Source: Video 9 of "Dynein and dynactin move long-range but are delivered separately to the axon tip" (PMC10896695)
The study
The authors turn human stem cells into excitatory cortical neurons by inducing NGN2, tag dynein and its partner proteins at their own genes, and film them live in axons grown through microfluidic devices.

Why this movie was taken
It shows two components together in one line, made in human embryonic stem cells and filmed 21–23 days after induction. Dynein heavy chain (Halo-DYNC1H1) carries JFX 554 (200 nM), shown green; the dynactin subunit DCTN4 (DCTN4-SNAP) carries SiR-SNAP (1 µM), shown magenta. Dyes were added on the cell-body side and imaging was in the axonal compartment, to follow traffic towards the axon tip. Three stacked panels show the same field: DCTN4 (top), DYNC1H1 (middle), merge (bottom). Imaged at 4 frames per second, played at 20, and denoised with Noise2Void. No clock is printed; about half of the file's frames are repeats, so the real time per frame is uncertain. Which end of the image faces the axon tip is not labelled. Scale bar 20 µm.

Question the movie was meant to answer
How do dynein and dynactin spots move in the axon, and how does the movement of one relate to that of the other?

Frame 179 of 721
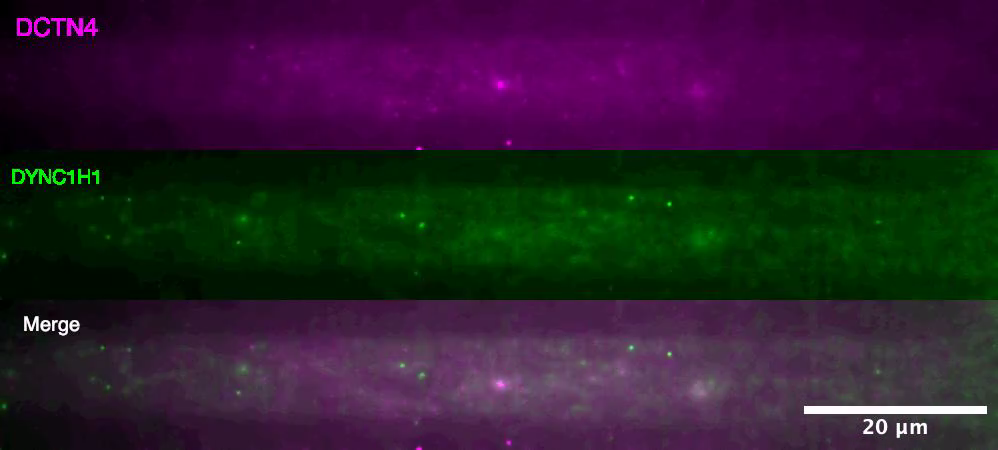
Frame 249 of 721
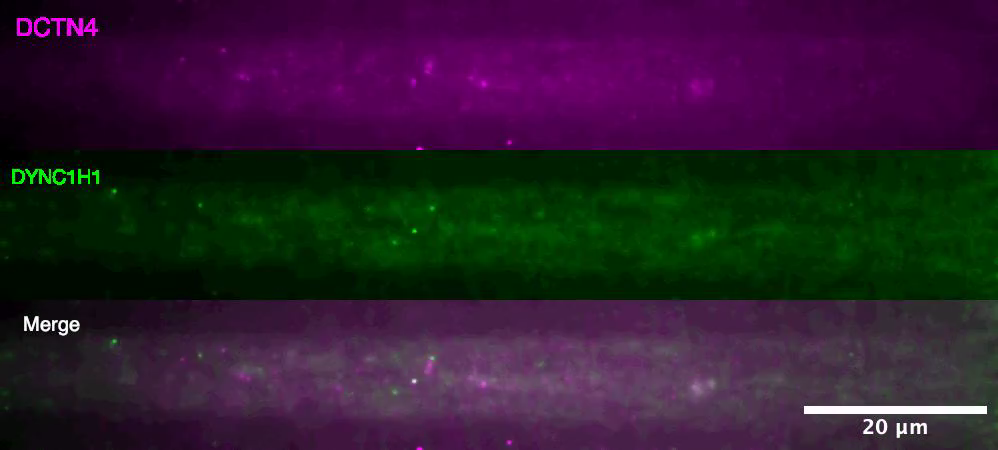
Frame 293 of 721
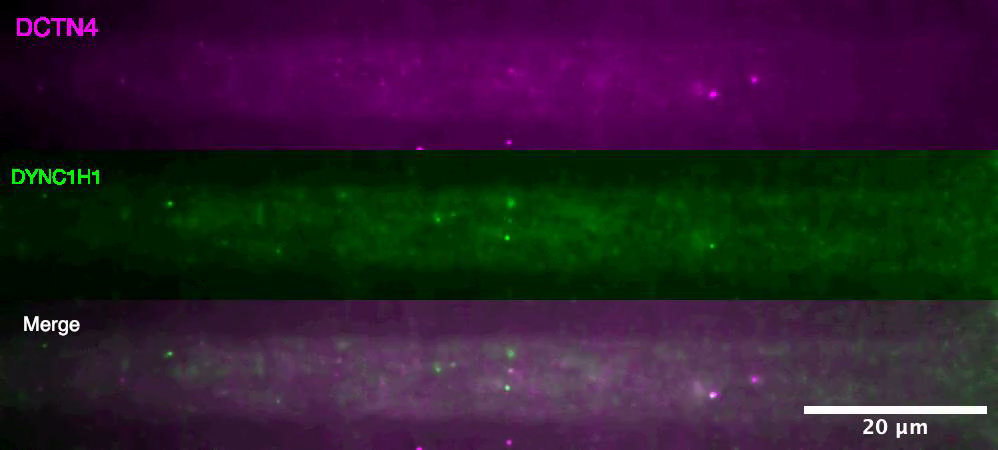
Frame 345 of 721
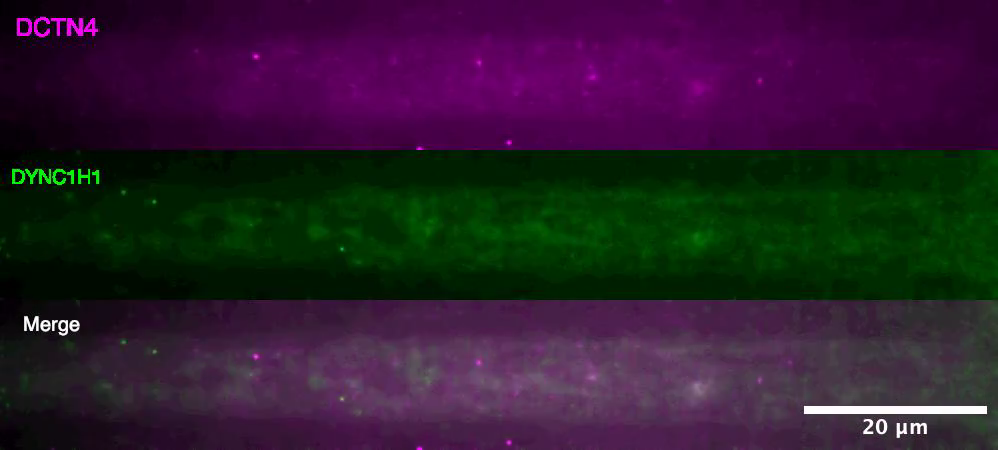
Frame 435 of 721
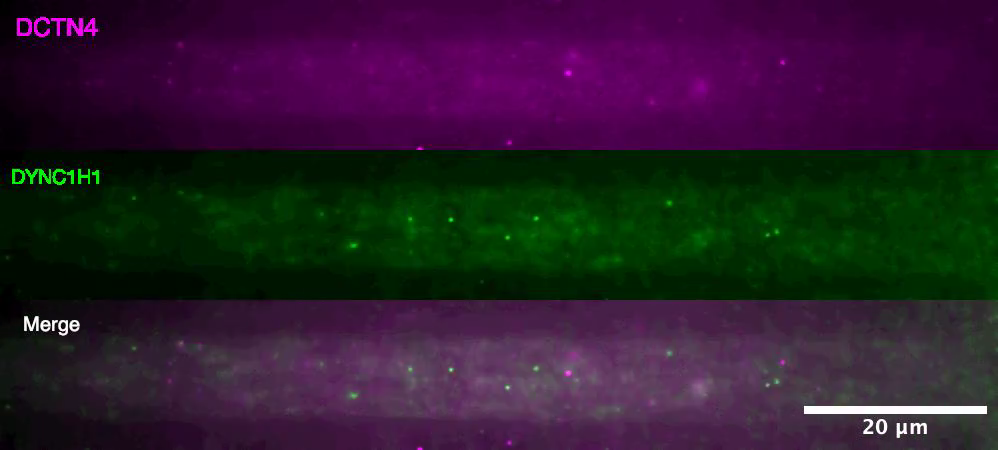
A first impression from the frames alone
Dynactin stops about 0.8 µm short of the dynein hotspot, and DCTN4 appears there again later. Seen: the fast DCTN4 carrier halts and holds (165-227) about 0.8 µm upstream of the recurrent DYNC1H1 site, with only about 0.2 µm lateral difference. DYNC1H1 lights its own site during the stop (186, 206) without the two merging. DCTN4 appears within about 0.4 µm of the same stop at 391 and 433, after the first carrier had backed away. Inference: one local structure on this track may hold dynactin on one side and dynein on the other, for instance a microtubule end, a small bouton or an organelle. Dynein and dynactin could meet at such a place. The later DCTN4 appearances may be passing runners.

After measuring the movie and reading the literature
Dynactin carrier stops beside an immobile dynein spot
In one event, a dynactin-carrying particle stops for about 19 seconds roughly 0.9 µm from a fixed, flickering dynein spot and then backs away, but such closeness is what chance would give, and the particle briefly has dynein-channel signal of its own, so the idea that the place keeps the two proteins apart is not supported.

Tests missing first: no microtubule, bouton or organelle marker, no other two-colour movie and no raw intensities. Everything below rests on one event.

Seen. A DCTN4 carrier enters from the left, stops at frame 153, holds until about 227 (about 19 s) and then backs away. The dynein site lies 0.8–1.0 µm further on and 0.3 µm to the side, and lights during the stop without merging. One two-colour spot 12 pixels away aligns to 0.2 pixel, so the gap is real. DCTN4 reappears at the stopping place in 9 of 30 kept frames between 387 and 445, matched by 0.16% of other places in that window and 1.6% at their own best window. These flickers are weak. The one bright runner that crosses does not slow.

What it means. A structure with dynactin on one side and dynein on the other is not supported. The dynein spot is diffraction-sized and nearly fixed, on and off long before the carrier comes and dark after 525. Blinking and bleaching would explain this. Against that, it has one unbroken plateau at 287–307, it is one of only two recurrent sites, and the other is still on at 693. Its on-time is unrelated to the stop. The spacing is ordinary: 7 of 26 DCTN4 dwells lie 0.5–1.2 µm from a dynein dwell, with 5.7 expected. A looser list did give more closeness than chance, p 0.008, but included very brief and permanent spots.

The carrier is also not free of dynein-channel signal. During 153–183 that signal is 24.6 against 11.5 ± 2.2, then 12.2 while DCTN4 remains. Of 471 other places none showed so large a rise and drop together, though the same place reads 17–19 at times with no stopped carrier. Among 11 DCTN4 dwells this fading occurred once; one dwell kept dynein throughout and nine had no clear rise. Two control dwells show no leakage of the far-red dye. Dynein was not detected on the retreating carrier.

My inference, untested, is a larger bidirectional carrier that stalls near an unrelated immobile dynein spot and reverses. Cause and carrier identity are unknown.

In print. Fig. 5D appears to plot this field, stop included, without comment. Fig. S2 gives average pauses of about 0.7 s, much shorter than this stop. Dynactin outlasting dynein on microtubules (PMC10798859) and pausing at shared places (PMC7873188) are known. What is left is one fading dynein signal on one stalled carrier, which more of the authors' 25 two-colour movies could test.

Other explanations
1. One local structure holding DCTN4 on one side and dynein on the other: about 8%. For: offset survives the registration check; DCTN4 flicker returns; the dynein site is one of only 2 recurrent ones. Against: spacing and timing tests negative, dynein signal on the carrier, one runner passes without slowing.
2. A weak stalling place for DCTN4 alone, dynein spot irrelevant: about 15%. For: 9 of 30 frames at 387–445. Against: 1.6% at other boxes' best window; down to 4–5% of frames after 451; 1 runner of 1 passes.
3. Misregistration hiding a true merge: under 2%; based on 1 two-colour spot plus a pair histogram peaking at zero offset.
4. Non-specific SiR in an organelle: not excluded for this carrier; authors saw it in untagged cells with axonal labelling and retrograde traffic, but say not with the protocol used here. About 5%.
5. The dynein spot as stuck dye on glass: a variant of the best explanation, not separable here.

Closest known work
PMC10896695 (source, opened): plots this event in Fig. 5D; reports mostly separate dynein and dynactin; silent on the stop. Nearest.
PMC10798859 (opened, passages): in HeLa about 50% of dyneins stay stationary on microtubules (177 of 329) and p150 stays bound longer than dynein (2.5 s); same idea of lasting dynactin and briefer dynein; differs in cell type, and there is no place followed through a stop and reversal.
PMC7873188 (opened, passages): vesicle precursors in C. elegans pause at repeated places taken as microtubule ends while others traverse; requires at least 5 pauses and 10 traverses per site, against 1 stop here; no dynein or dynactin imaged.
PMC10662051 (abstract only): vesicles with dynein-dynactin-BICD2 and kinesin-3 run, pause and reverse in vitro.
Left as new: only the single instance of dynein-channel signal fading from a stalled carrier that keeps DCTN4.

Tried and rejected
Channel misregistration: rejected; an earlier whole-image correlation suggested a 3 px shift, but it follows diffuse axon structure. Dynein changed by the stop: no effect. A looser dwell list gave significant overall proximity (20 of 42 within 10 px, p 0.008), which speaks for some shared places, but it included very brief and permanently bright spots; stricter lists were not significant. Crosstalk: rejected by two control dwells. Later DCTN4 as passing runners only: rejected for 391 and 433. Dynein lost during DCTN4 stops as a general rule: not supported, 1 of 11. Dynein staying with the retreating carrier: not detected, 1.2 against 0.6 ± 0.85. First V10 kymograph failed because the movie is inverted; redone.

